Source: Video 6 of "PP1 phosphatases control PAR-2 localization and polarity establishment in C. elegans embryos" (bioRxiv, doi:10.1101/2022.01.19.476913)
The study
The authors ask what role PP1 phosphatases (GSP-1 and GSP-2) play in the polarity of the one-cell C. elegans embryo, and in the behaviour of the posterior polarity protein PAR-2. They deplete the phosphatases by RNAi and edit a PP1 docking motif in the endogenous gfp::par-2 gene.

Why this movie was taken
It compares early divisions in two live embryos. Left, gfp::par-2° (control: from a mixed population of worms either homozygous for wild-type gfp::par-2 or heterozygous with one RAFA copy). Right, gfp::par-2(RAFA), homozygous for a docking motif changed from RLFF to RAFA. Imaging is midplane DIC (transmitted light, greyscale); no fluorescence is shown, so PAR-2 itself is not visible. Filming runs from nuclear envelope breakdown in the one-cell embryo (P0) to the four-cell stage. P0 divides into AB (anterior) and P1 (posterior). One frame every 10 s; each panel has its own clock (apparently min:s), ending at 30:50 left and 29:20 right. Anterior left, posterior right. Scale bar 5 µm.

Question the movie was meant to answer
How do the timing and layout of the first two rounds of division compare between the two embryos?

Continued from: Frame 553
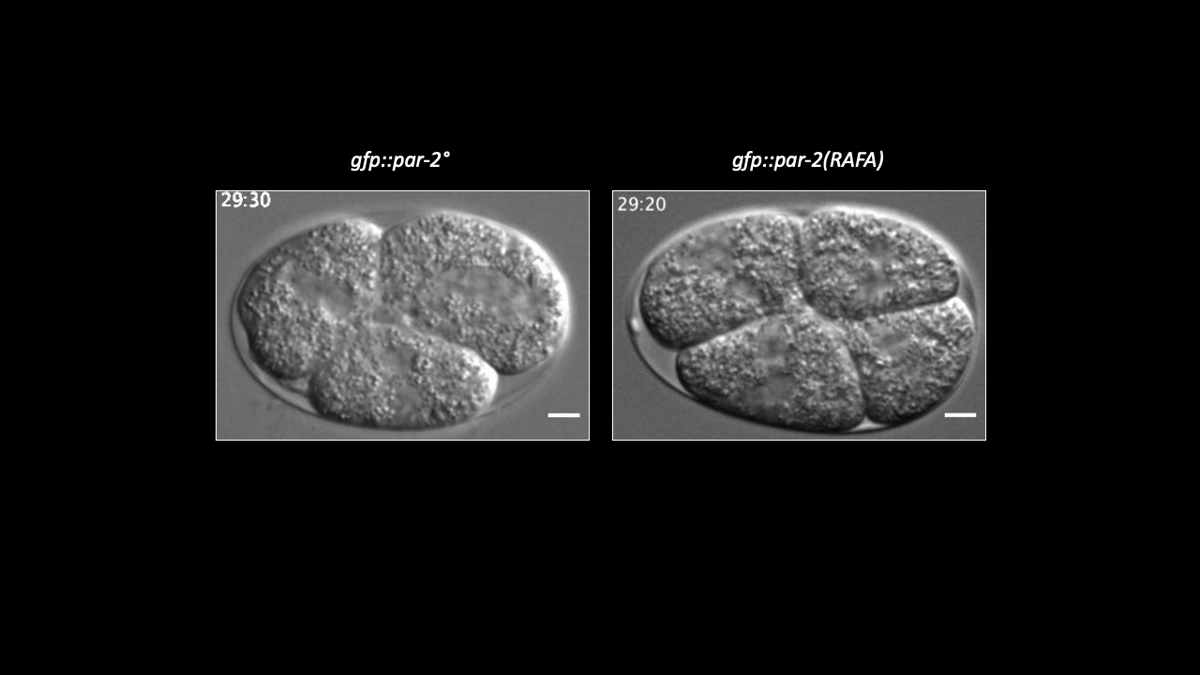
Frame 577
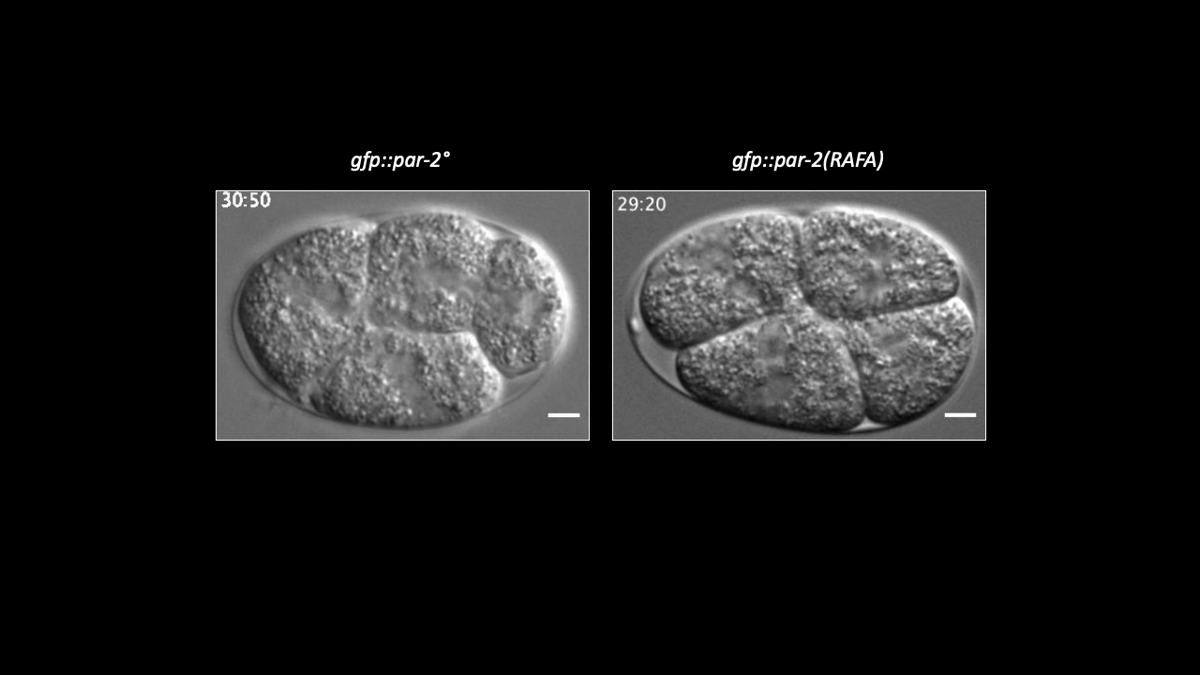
The control P1 cell cleaves across the long axis, producing a larger EMS and a smaller posterior P2. P1's outer margin is only flattening around 29:50, a notch appears by 30:10, and between 30:30 and 30:50 the furrow deepens sharply. A boundary now curves in from P1's contact with ABp. The actomyosin ring probably closes around the posteriorly placed midzone, where a clear zone still bridges EMS and P2, so closure is unproven. A granule-free bulge on P1's posterior flank at 30:10 may be a cortical bleb from contractile pressure.

ABa also spreads against the eggshell, closing its gaps, as cells do when mitotic tension relaxes. The control thus takes the wild-type diamond layout: EMS touches ABa and ABp, and P2 touches ABp and EMS, contacts known to carry Notch and Wnt signals. P1 furrows about eight minutes after AB here, against under two in RAFA; the control gap is unusually long, so the contrast may be exaggerated. RAFA is held at 29:20.

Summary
PAR polarity makes P0's daughters unequal in size, division time and spindle axis by controlling spindle pulling and the sharing of cell-cycle regulators. Both zygotes start at nuclear envelope breakdown (00:00). The control furrows from about 03:40 and RAFA from about 04:40, and each produces a larger AB and a smaller P1, with full interphase nuclei by 10:50.

The sisters then differ. Control AB is in mitosis by 19:50 and in anaphase on a transverse spindle at 22:10 while P1's nucleus is intact. AB notches by 22:40 and skews, with ABp sliding beside P1. P1's nuclear outline fades only by about 24:20, and it cleaves across the long axis from 30:10, giving a nearly complete diamond by 30:50. In RAFA, AB's nucleus breaks down at about 19:10–19:30 and P1's only about a minute later. RAFA P1's clear zone is transverse by 24:00–24:30. AB indents at 23:30 and P1 by 25:10, both on transverse spindles, giving two anterior and two posterior cells by 29:20. No PAR protein is visible here, but in the companion fluorescence movie GFP::PAR-2(RAFA) shows no cortical enrichment in the zygote or P1, so loss of cortical PAR-2 is the likely cause.

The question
Clearly for layout, and in direction for timing, in these two embryos. The first division is unequal in both (10:50). In the second round, control AB furrows about eight minutes before P1; in RAFA the gap is under two minutes (22:10, 25:10), close to but not exactly synchronous. Control AB divides transversely and P1 along the long axis, whereas both RAFA sisters divide transversely, so EMS and P2 are not arranged front to back (final frame). Loss of asynchrony is also known in *par-2* mutants (PMC4319824). The size of the timing effect is uncertain. The legend says these embryos were chosen near their population means, yet P1 usually divides about two minutes after AB (PMC7859328), as in a wild-type embryo of another movie in this study. There is one embryo per genotype here, and the control may carry one RAFA copy.

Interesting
First, RAFA keeps a larger AB, its cleavage plane at about the control's position, although timing and P1 spindle axis are altered. Because cortical PAR-2 is already missing in the companion RAFA zygote, some other asymmetry, perhaps residual PAR-1, LGL-1 or early cortical flow, may suffice to displace the first spindle. I am fairly sure of the pattern but not the cause. Measuring AB area and GR-1/2 homologues GPR-1/2 at the cortex in many RAFA zygotes, with and without *lgl-1* RNAi, would test this.

Second, RAFA P1 enters mitosis about four minutes before control P1, although RAFA furrowed later in P0 and AB. P1 is therefore early relative to its own sister, perhaps by inheriting more PLK-1. It is not early in absolute terms, since the other wild-type P1 enters sooner still. Confidence is moderate, as DIC shows breakdown poorly and control P1 was slow. Histone and PLK-1 reporters, then partial *plk-1* RNAi, would test it.

Third, control P1 takes about six minutes from outline fading to furrowing, and RAFA P1 about five, against roughly three for the control P0. The control's long gap may thus combine late entry with slow mitosis, perhaps through spindle-checkpoint delay or mounting stress. Confidence is low, because breakdown is timed by eye. Repeating the movie with a histone marker and *mdf-2* RNAi would test it.

